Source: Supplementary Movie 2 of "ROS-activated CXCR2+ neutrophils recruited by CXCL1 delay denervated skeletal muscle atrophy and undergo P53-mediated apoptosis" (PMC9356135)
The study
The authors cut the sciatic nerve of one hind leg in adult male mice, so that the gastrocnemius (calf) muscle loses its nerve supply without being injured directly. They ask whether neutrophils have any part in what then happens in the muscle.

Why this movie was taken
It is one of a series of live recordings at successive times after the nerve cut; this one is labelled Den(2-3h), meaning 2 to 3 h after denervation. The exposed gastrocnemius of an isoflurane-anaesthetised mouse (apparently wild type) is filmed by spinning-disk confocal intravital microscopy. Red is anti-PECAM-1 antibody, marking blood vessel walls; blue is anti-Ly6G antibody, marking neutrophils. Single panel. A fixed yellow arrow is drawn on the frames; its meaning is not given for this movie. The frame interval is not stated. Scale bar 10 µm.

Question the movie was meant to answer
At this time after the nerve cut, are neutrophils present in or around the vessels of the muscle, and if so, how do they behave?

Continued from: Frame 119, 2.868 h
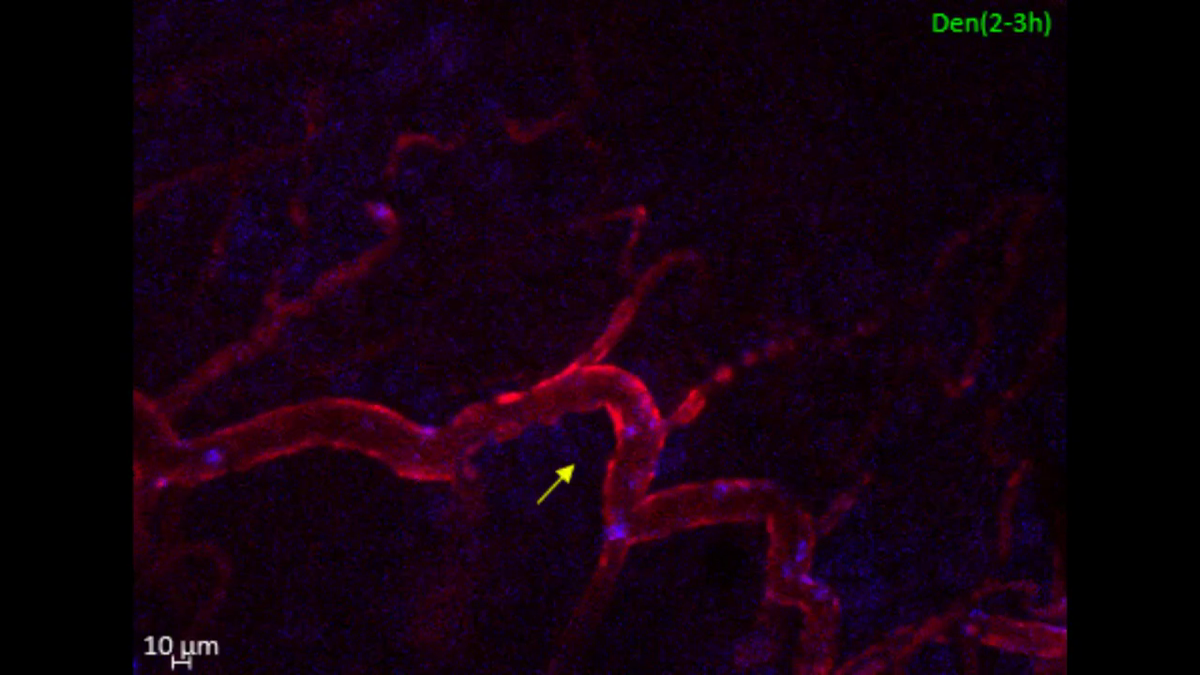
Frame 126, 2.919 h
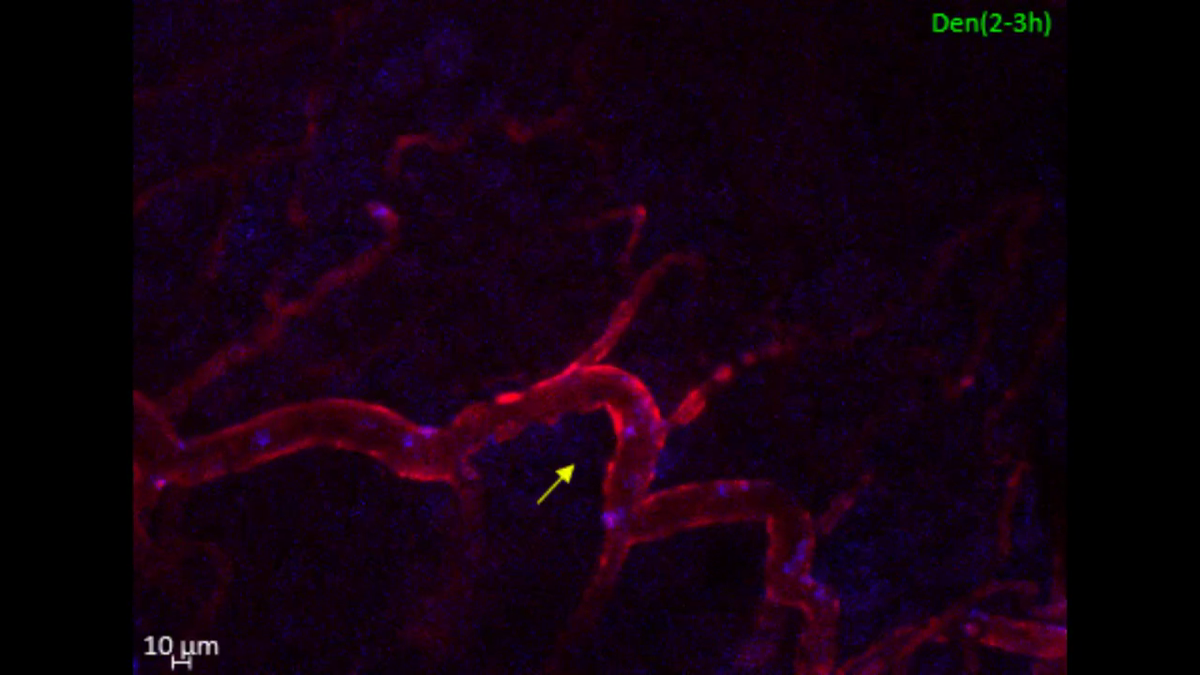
Two neutrophils leave the side-branch junction together and pass through the vessel in close succession, neither captured nor diverted by the bend. The bright Ly6G-positive signal at the junction has separated into two cells by 2.875 h, as expected if one came from the horizontal limb and one from the side branch. They pass the arrested cell below the bend, lie close together at the apex at 2.890 h, and then draw apart. The leader is past the constriction at 2.904 h and far along the straight segment by 2.919 h, averaging about 40 µm per view. The follower covers about 25 µm per view. Two cells in the same vessel at the same moment thus move at different speeds, so bond strength or position in the flow, and not just the rate of blood flow, probably sets the pace, which fits rolling.

Another neutrophil comes along the horizontal limb from 2.897 h and reaches the junction by 2.919 h, confirming that limb as a supply route.

Neutrophils below the apex, on the constriction's opposite wall, on the horizontal limb and in the distant narrow vessel remain, so arrest is selective. Signal beside the weakly outlined wall flickers as travellers pass, but no neutrophil clearly exits.

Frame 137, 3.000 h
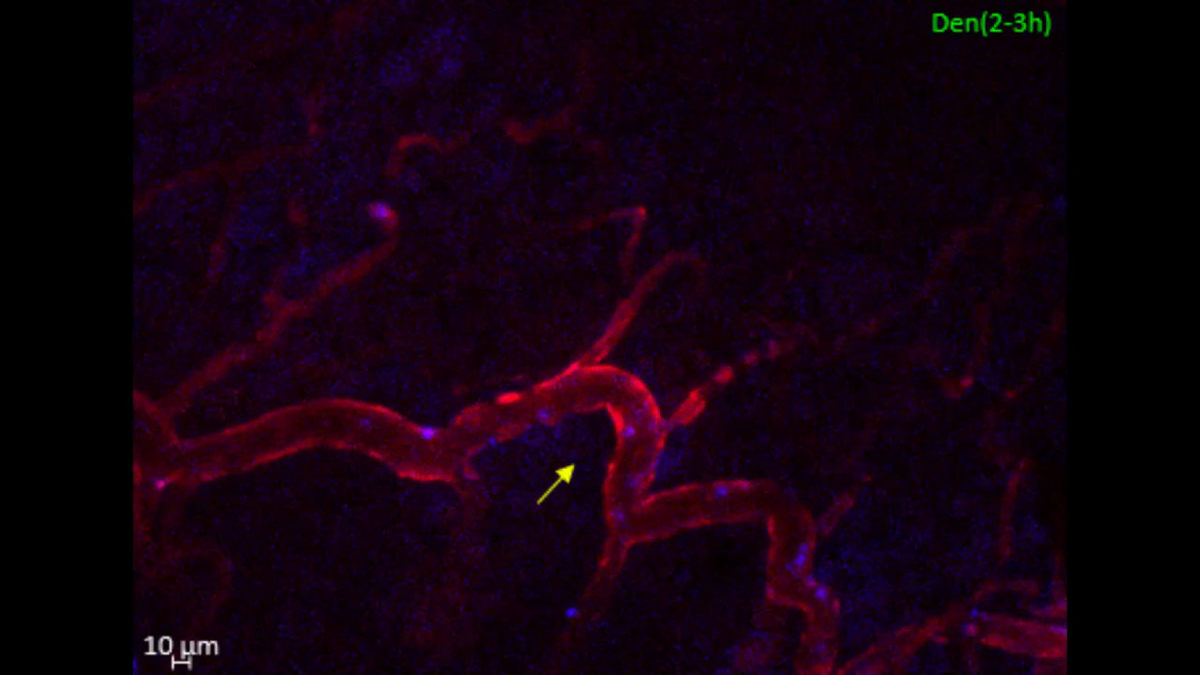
Rolling-like traffic continues to the end of the interval without clearly adding to the arrested population. The two Ly6G-positive cells in the straight segment move on downstream, the leader reaching the branch point by 2.926 h and the follower soon after. The junction cell rounds the bend, lies before the constriction at 2.949 h, just beyond it at 2.956 h and far along the straight segment at 2.971 h. Its steps of about 25-50 µm up to the bend, and up to about 70 µm beyond, favour blood-driven movement over crawling, perhaps with brief releases between bonds. Another cell comes along the horizontal limb from about 2.94 h, slows across the junction, and occupies the stretch before the constriction at 3.000 h.

A neutrophil also appears in or against the side branch, about 50 µm from the junction. Another cell was seen coming up this branch earlier, so it may be a further arrival, but one view gives no direction, and the faint wall leaves its side of the endothelium unresolved.

Neutrophils below the apex, on the constriction's opposite wall, on the horizontal limb and in the distant narrow vessel still hold, while the outer-bend signal has become weak. At 2-3 h, this movie therefore shows selective arrest and transit, with exit unshown.

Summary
The gastrocnemius vessel carries neutrophils along endothelium that behaves as if activated: a few arrest and most keep moving. From about 2.04 h Ly6G-positive cells travel one way, from the descending segment along the horizontal limb, around the bend and down the straight segment, mostly 15-35 µm per view. This suggests blood-driven rolling on selectin bonds that break as fast as they form. Cells also enter from the small vessel at the constriction (2.404-2.419 h) and the lower side branch (2.853-2.868 h). Such converging flow makes a venule likely. Two arrivals settle at about 2.26 and 2.30 h, on the horizontal limb and below the bend, and a third in the descending segment at about 2.33 h. All hold afterwards, probably by integrins. Held spots rise from about 9 to 14 by 2.42 h, partly with sharper focus, then level off. Traffic was intermittent, with a lull near 2.55 h and a peak at 2.87-2.93 h. PECAM-1 outlines stayed continuous apart from the weak stretch at the constriction.

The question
Largely answered for presence and behaviour. Neutrophils are in the muscle's vessels 2-3 h after the nerve cut: some hold to the wall (below the bend, constriction, horizontal limb) while others roll past (2.05-2.18, 2.456-2.515, 2.62-2.69 and 2.868-2.919 h). None clearly exits. The same vessel in the 0-2 h recording first lacks cell-sized Ly6G spots and later has a few, and in the 3-6 h recording has about 20, so recruitment grows with time. Speeds and holding times remain unknown: steps per view are similar in the 3-6 h recording, whose label would make its frames nearly twice as long, so the label hours are probably not a clock. Without a sham-operated muscle, denervation cannot be credited, because surgical exposure alone induces P-selectin-dependent rolling in mouse cremaster [PMC4396399].

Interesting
First, adhesion may be reversible. One of two neutrophils on the horizontal limb faded out around 2.46-2.54 h while its neighbour stayed, and the outer-bend cell dimmed gradually in place from about 2.63 h as others brightened, so general bleaching is unlikely. Weak integrin activation, slow crawling or change of depth could each explain this. My confidence in release is low to moderate. Photoconverting single neutrophils and blocking LFA-1 or Mac-1 would test it.

Second, cells slow at the side-branch junction and take longer steps in the straight segment, yet two cells together at 2.875-2.919 h differ in speed. Local shear and individual bond strength may both matter. I am moderately sure of the pattern, from one vessel. Bead flow mapping with P-selectin and ICAM-1 staining would separate them.

Third, Ly6G signal beside the weakly outlined wall brightens mid-movie and fades without moving outward. It could be a cell at the mouth of the small joining vessel, a cell on an out-of-focus wall, or a slow exit site. My confidence in exit is low. Z-stacks with a plasma dye and basement-membrane label, compared with sham muscle, would resolve it.

